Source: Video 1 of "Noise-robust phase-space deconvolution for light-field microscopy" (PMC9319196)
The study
A light-field microscope records a volume in a single camera shot, and the 3D image is then computed by deconvolution. The authors write a new deconvolution algorithm and test it on simulated data and on a living zebrafish larva.

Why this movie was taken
It is the test on a living sample under low light. The heart region of a larva embedded in 1% agarose is filmed with a 20×/0.5 NA objective. Green: EGFP, endothelial cells. Magenta: DsRed, red blood cells. The colours are recorded alternately, 97.5 volumes per second each (about 10 ms per step), 2 ms exposure. Upper row: reconstruction by an earlier algorithm ("Lu et al."); middle row: the authors' ("Ours"); bottom: raw centre view. The opening shows single planes at Z = +10 and -10 µm; a later part shows XY and XZ maximum projections. The clock is in ms and does not run continuously through the file. Scale bar 100 µm. Age and line are not stated.

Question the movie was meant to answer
What heart and blood cell movement can be seen, and how do the two reconstructions of the same recording compare?

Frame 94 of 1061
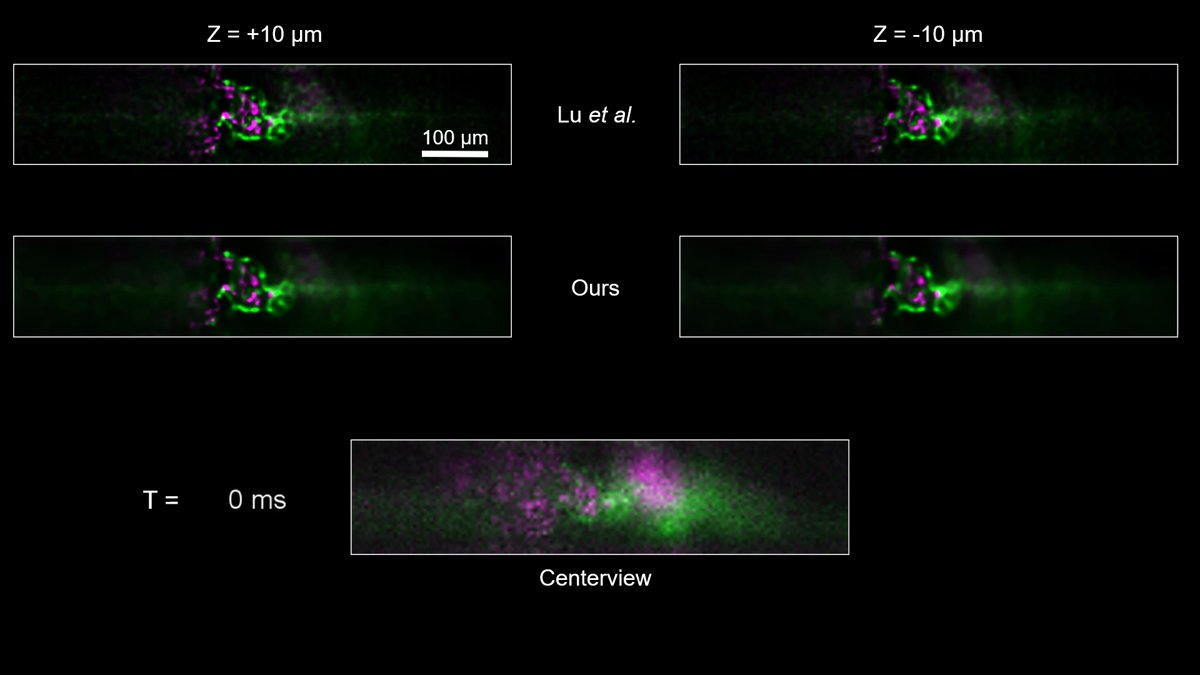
The larval zebrafish heart is a two-chambered pump: blood enters the atrium, passes the atrioventricular canal into the ventricle and leaves through the outflow tract. Contracting myocardium, unlabelled here, drives it; EGFP marks the endothelium, including the endocardium lining the chambers, and DsRed marks the nucleated red cells they move. Larval hearts typically beat two to three times a second, so 10 ms steps should divide each beat into roughly 30 to 50 moments, enough to follow wall motion and perhaps single red cells.

At 0 ms, the endocardium encloses a blood-containing cavity roughly 80 µm across, with red cells inside its broken outline. It narrows into a compact lobe whose strands fan out at -10 µm, probably folded endocardium near a canal or outflow, or a second chamber cut obliquely. More red cells lie outside the opposite side, where little endothelium is resolved, perhaps in an adjoining chamber or inflow path. One instant cannot identify the chambers, the phase of the beat or the flow direction.

Both reconstructions place wall and blood alike, so this layout does not depend on the algorithm. The authors' version removes much of the background grain; the raw view blurs the endocardium and is dominated by a hazy DsRed patch, probably blood outside these planes.

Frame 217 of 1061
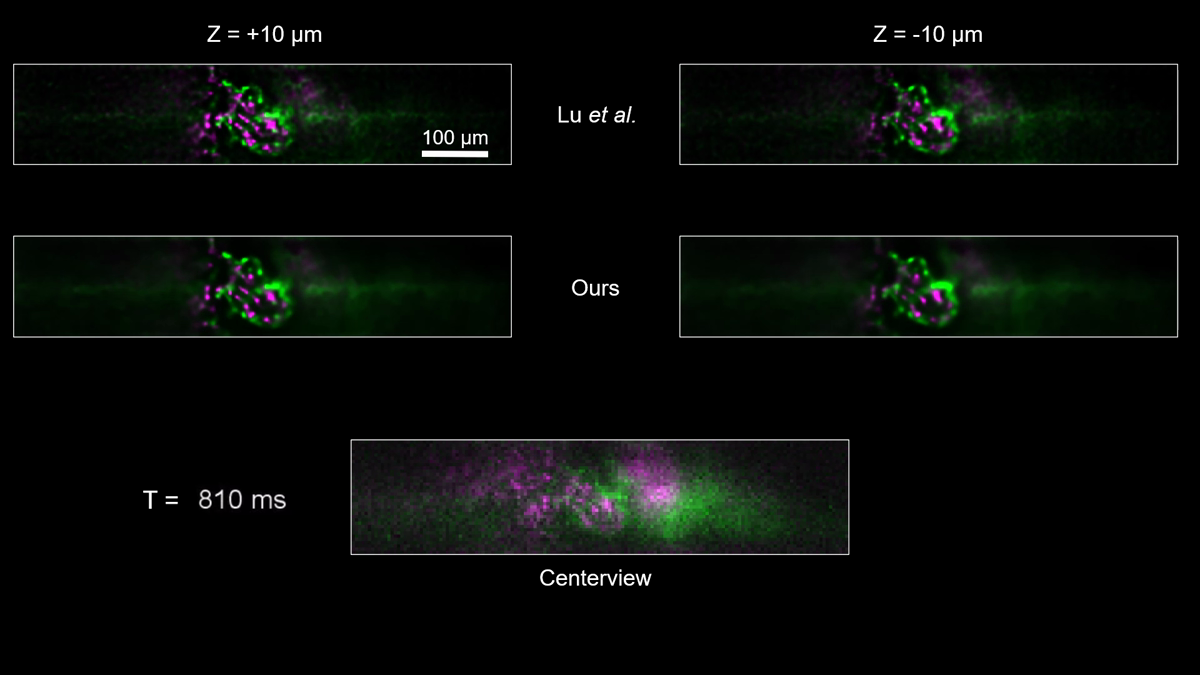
The heart completes about two beats: similar layouts of wall and blood recur about every 390 ms, or 2.6 per second, as expected for a larva. Two blood pools fill in alternation. When the hazy DsRed pool is strong, the neighbouring endocardium is drawn into a compact, bright outline; by 140 and 550 ms that pool has faded while the neighbouring cavity has widened and packed with red cells. By 270 and 680 ms the blood forms a round mass farther along, and the endocardium behind it has narrowed, most clearly at 680 ms.

The scattered red cells on the other side of the cavity show which way blood goes. They drift toward the cavity while it fills and edge back briefly when its near end narrows. That side is therefore probably the venous inflow, which makes the cavity the likely atrium and the hazy pool, farther downstream, the likely ventricle. Flow through a valve is unresolved. At 810 ms, slightly later in the beat than 0 ms, the compact lobe holds red cells, so it is a blood-filled lumen, not merely folded endocardium.

At 270 ms the authors' planes lose DsRed while the earlier reconstruction and raw view retain it: a processing dropout, not emptying.

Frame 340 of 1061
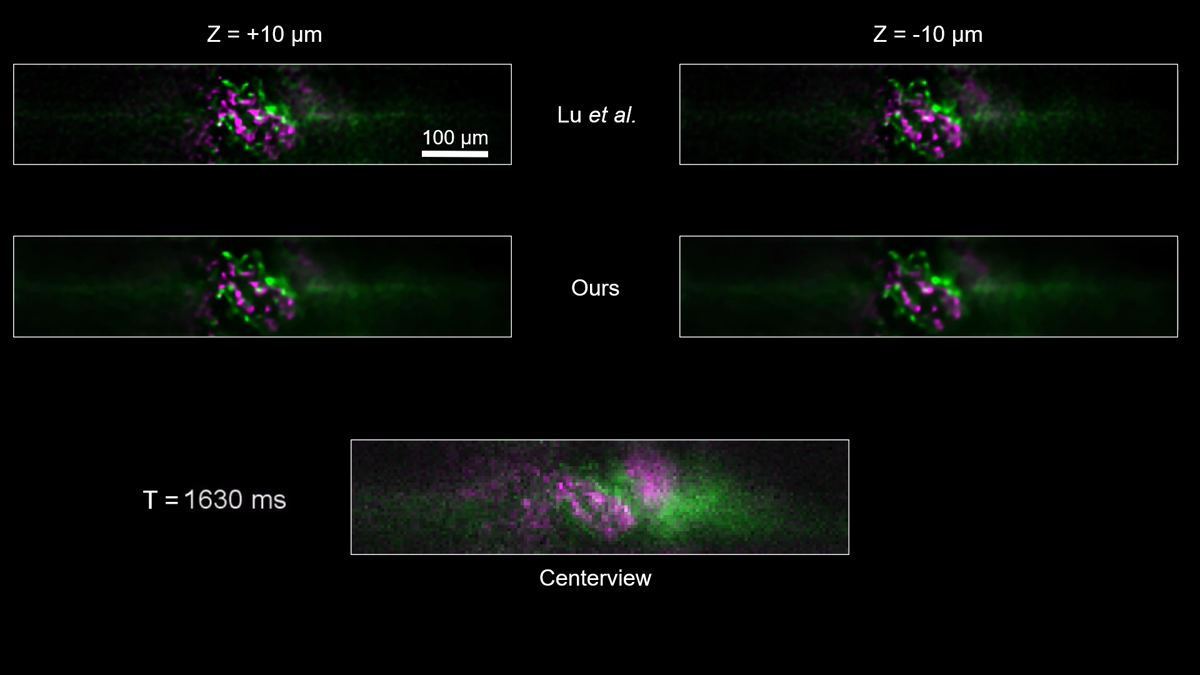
The heart completes two more beats at the same pace, with comparable states about 390 ms apart. At 950 and 1350 ms the endocardium surrounds a wide cavity full of red cells while the hazy neighbouring pool is weak. By 1080 and especially 1490 ms, the inflow part of that endocardium has collapsed into a single strand, as if opposing walls had been squeezed together and the blood expelled. The strand is probably the emptied inflow end of the atrium in systole, although an edge-on canal could look similar.

The round blood mass beyond the strand lies on the hazy pool's side. It is probably blood in the far part of the atrium on its way out, because the pool is weakest while the mass is fullest (about 1050 ms) and is strong again once the mass has gone (1500 ms). A separate chamber between the two is still possible. At 1630 ms the cavity has reopened with red cells inside while the pool is still visible, so the atrium refills before the probable ventricle has emptied. Valve flow remains unresolved.

Both algorithms recover the collapse; the authors' planes have less grain but also weaker DsRed in the round mass at 1080 ms, and they lose all EGFP for one step at 960 ms while the earlier reconstruction keeps it.

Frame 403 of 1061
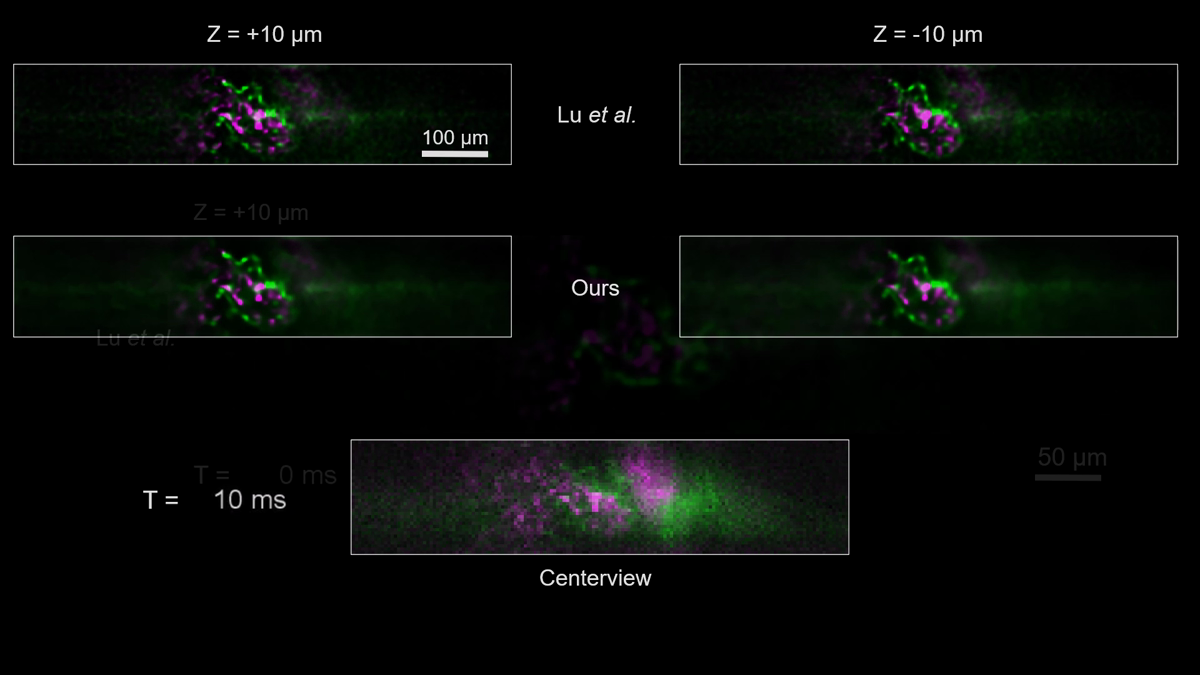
The heart completes one more exchange, now sampled finely enough to show its order. From 1630 to 1760 ms the endocardial cavity widens and packs with red cells as the hazy pool fades. By 1820 ms blood forms a round mass at its far side, and by 1870 ms the inflow part is a bare endocardial strand with the mass displaced beyond it. By 1900 ms the mass too has nearly gone and the pool is strong again. From the fullest cavity to the bare strand takes at most about 110 ms, much less than filling. By 1980 ms red cells have re-entered the cavity while the pool remains strong.

Blood thus appears in the cavity, then the mass, then the pool, and the scattered cells on the opposite side advance toward the cavity as it fills. This fits an atrium emptying into a ventricle, although no valve is resolved.

The authors' planes define the strand with less grain but again dim the round mass. The clock then resets to 0 and 10 ms, but the heart does not: the cavity carries on from its 1980 ms state and resembles about 1600 ms, one beat earlier, rather than the opening. The last volume is then held while the section fades, so it adds no motion.

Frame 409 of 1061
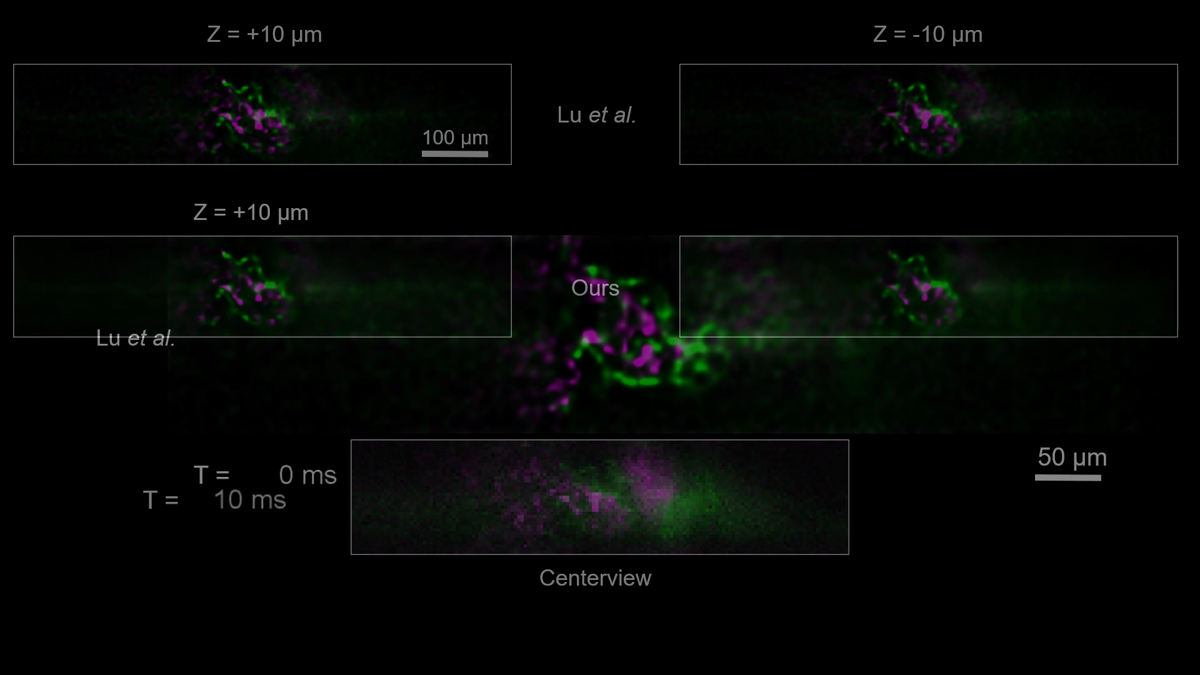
The heart shows no beat here: endocardium and red cells hold their positions while one section fades into the next, so the brightening is not a physiological change. The outgoing planes hold their last volume, labelled 10 ms, and the incoming enlarged plane, labelled Lu et al. at +10 µm, stays at 0 ms.

That single instant gives a closer look at the lining. A broken endocardial outline surrounds a cavity about 70 µm across, with red cells resolved as separate short clumps, some lying close to the wall. Beside it, a smaller endothelial lobe of about 40 µm encloses dark gaps and almost no DsRed. It is probably a narrow, nearly empty lumen, such as the undistended far end of the probable atrium or a canal. More red cells lie outside the opposite side, in the probable inflow path.

The plane is the same instant that opened the movie, enlarged. It differs from the outgoing planes because those were recorded about 2 s later and lie roughly 50 ms later in the beat, when the lobe has already opened and taken in cells.

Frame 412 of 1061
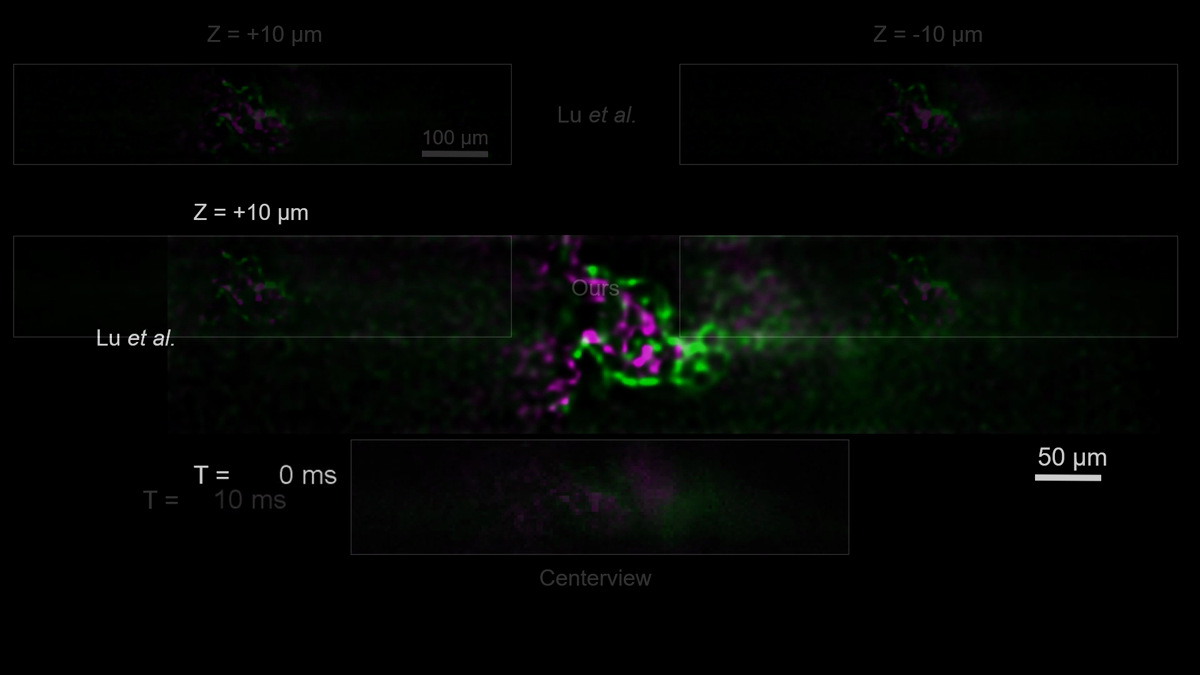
The heart again shows no movement. The endocardial outline and every DsRed clump keep their places while the clock stays at 0 ms, so the stronger signal is only the section finishing its fade-in and says nothing about contraction or filling.

At this fixed instant, a faint, grainy DsRed patch with some EGFP becomes visible beyond the small endothelial lobe. It brightens along with the incoming plane, so it belongs to this section and is not left over from the outgoing one. It is probably the neighbouring blood pool, lying mostly outside this plane and deeper or more scattered than the sharp cavity. The red cells stay separate inside the cavity, and one small DsRed clump sits at the junction between cavity and lobe. That could be a cell in a passage joining the two lumens, but a single still plane cannot show an open connection or a flow direction.

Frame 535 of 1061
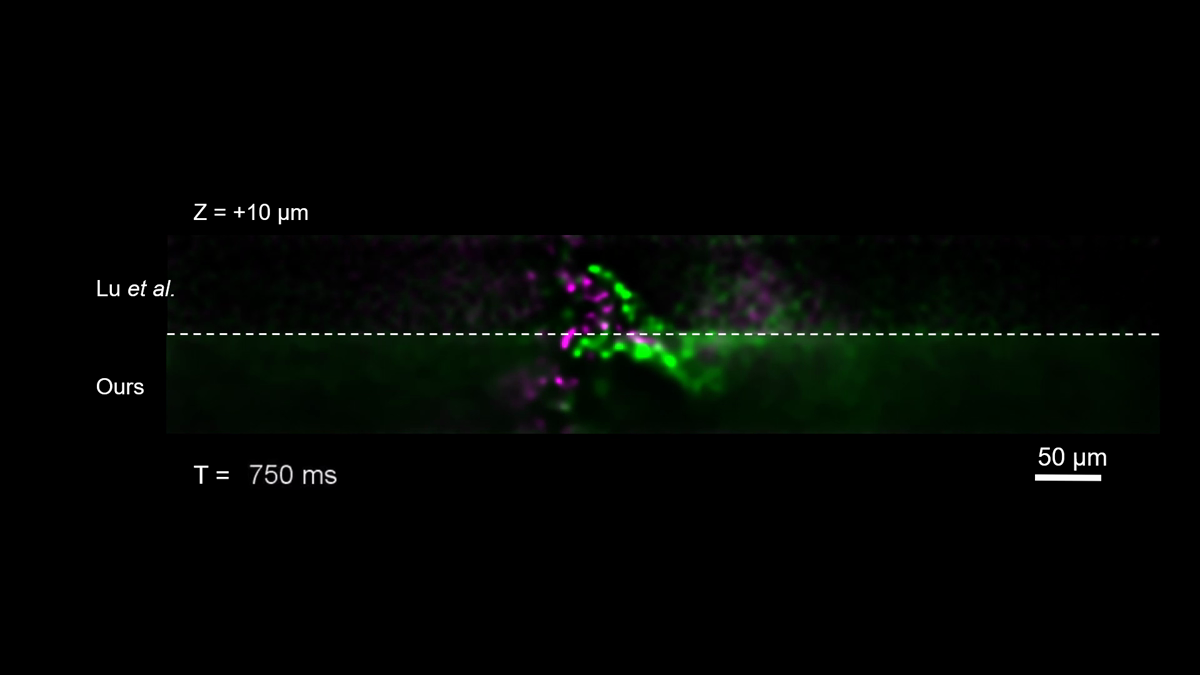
The heart completes nearly two cycles, and this closer plane shows where the cavity's blood comes from. Comparable states recur at 70 and 470, 210 and 620, 340 and 750 ms, so the rhythm holds near 390 ms. From 0 to 70 ms, red cells spread into the site of the small, nearly empty lobe. By 210 ms they pack a round mass capped by endocardium, while the hazy pool is weak. By 340 ms the plane holds only a folded endocardial strand and the pool is strong again, so emptying takes at most about 130 ms.

The red cells outside the cavity, on the side away from the pool, move toward it through most of each beat and edge back briefly while the strand is forming. At 750 ms they again line that side of the strand. This supports filling from an inflow path, with the cavity probably the atrium and the pool the ventricle, though no valve is resolved. The round mass may be the cavity's distended far end or a separate chamber.

The dim lower mass at 620 ms lies in the authors' half, so it is not evidence of less blood.

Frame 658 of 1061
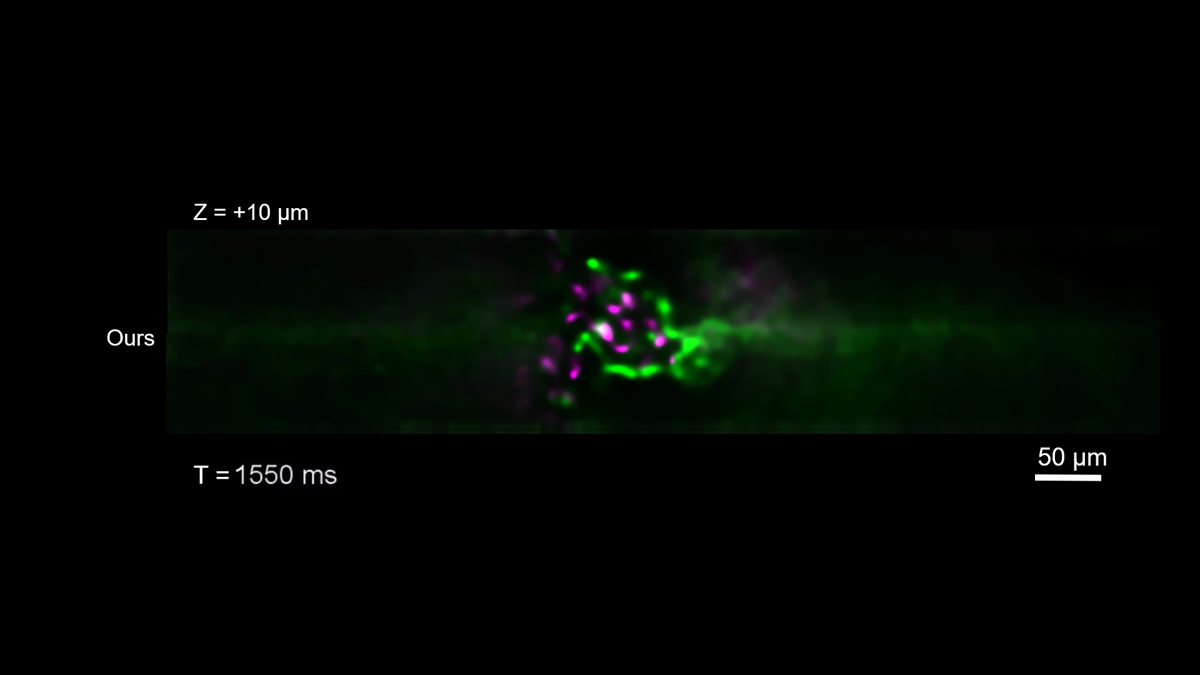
The heart completes two more cycles, and the gradual return of its emptied chamber shows refilling in detail. Matching states at 880 and 1290 ms, and at 1020 and 1420 ms, keep the beat near 390 ms. At 750 ms red cells lie along the folded endocardium, beside those persisting on the inflow side. The slightly later phases at 1160 and 1550 ms show that fold opened into a rounded cavity, while the small lobe toward the pool still holds almost no DsRed. Red cells then enter the lobe within a few tens of milliseconds, between about 1170 and 1210 ms, while the pool is still visible. They crowd it as the pool fades, by about 1300 to 1350 ms.

That order supports filling from the inflow side of a probable atrium, beginning before the probable ventricle has emptied, although the mass could still be a separate chamber filling through the lobe.

The authors' reconstruction fills the whole plane from about 1200 ms, and there the mass has bright, separate cells that dim by 1420 ms. The dim mass I noted at 620 ms may therefore partly reflect cells leaving the plane, not only the change of algorithm.

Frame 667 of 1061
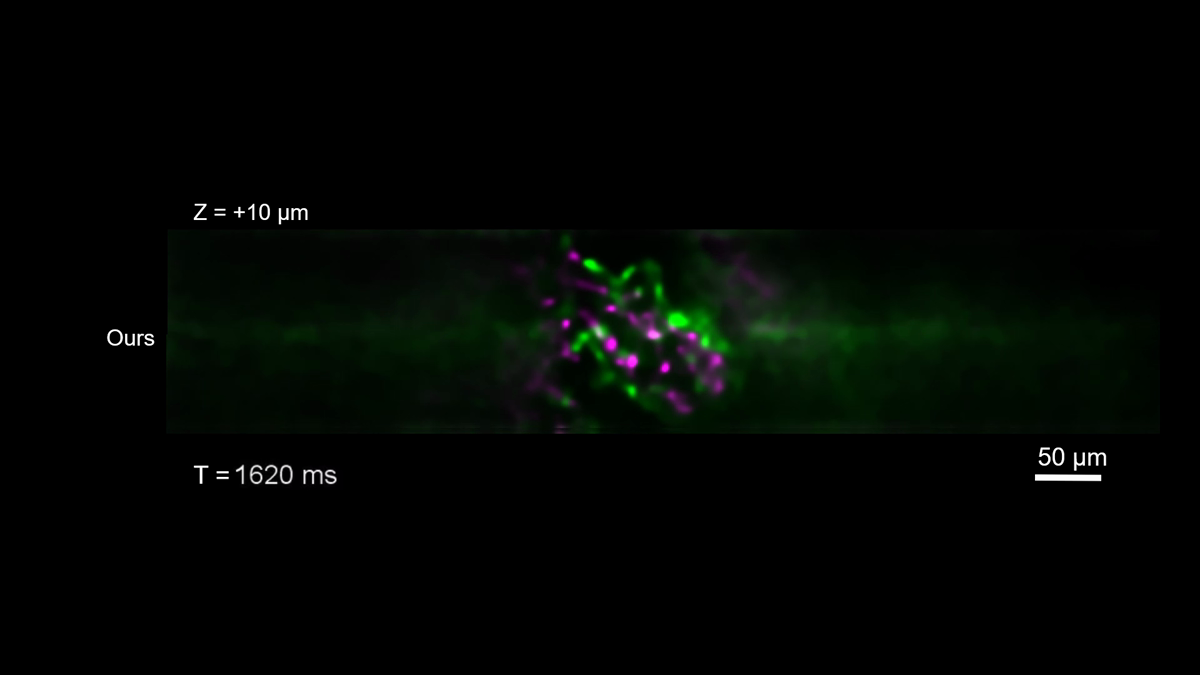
The narrow endothelial lobe opens and takes in red cells, in continuity with the rounded cavity, within about 70 ms. At 1550 ms it is about 40 µm across and nearly empty. A few cells stand at its mouth at 1570 ms, and by 1580 ms its outline has swollen with cells well inside. By 1620 ms it is about 70 µm wide and cells reach its far edge, so it opens fastest in the first 30 ms or so.

The round mass therefore appears to be this lobe distended, which weakens my alternative of a separate chamber filling through it.

The cavity stays open and holds cells throughout, with more entering or persisting on the presumed inflow side, while the hazy pool fades somewhat. That fits a probable atrium filling to its far end as the ventricle empties. A contracting upstream chamber pushing blood through a widening canal could look similar. No valve is resolved, and single cells cannot be followed reliably between steps.

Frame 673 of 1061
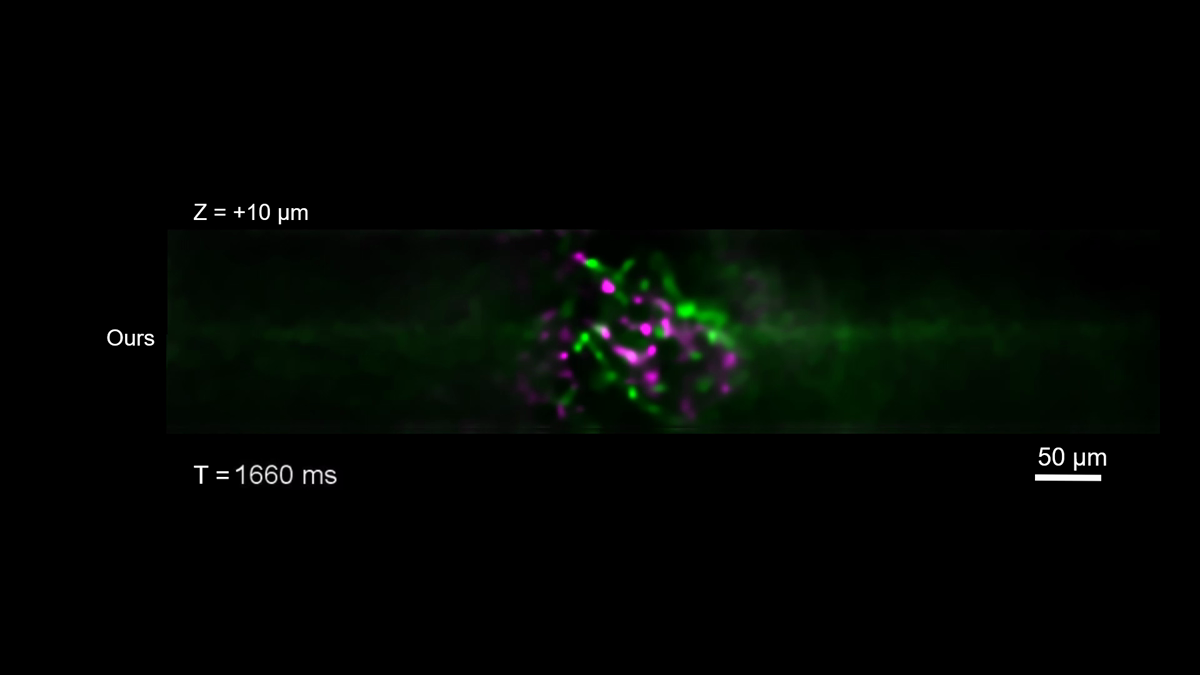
The probable atrium keeps filling, now lengthening toward the pool after having mainly widened. Between 1620 and 1660 ms the far front of red cells advances about 10 µm, a little more slowly than while the lobe was first filling, and reaches the lobe's endocardial edge, which itself shifts only a few micrometres. The thick endocardium capping the lobe moves the same way, while the wall near the inflow side hardly moves. The chamber thus extends at its far end rather than shifting as a whole, and nothing yet shows that filling is ending.

Red cells rearrange throughout the joined cavity and lobe, and the inflow side stays populated, which fits continued entry. The pool's DsRed thins further, as expected if the ventricle is emptying, though blood leaving this plane would look similar. Individual paths inside the crowded cavity are uncertain.

At 1650 ms all EGFP vanishes and returns within 10 ms. The endothelium cannot lose and regain a stable protein that fast, so this is a channel dropout.

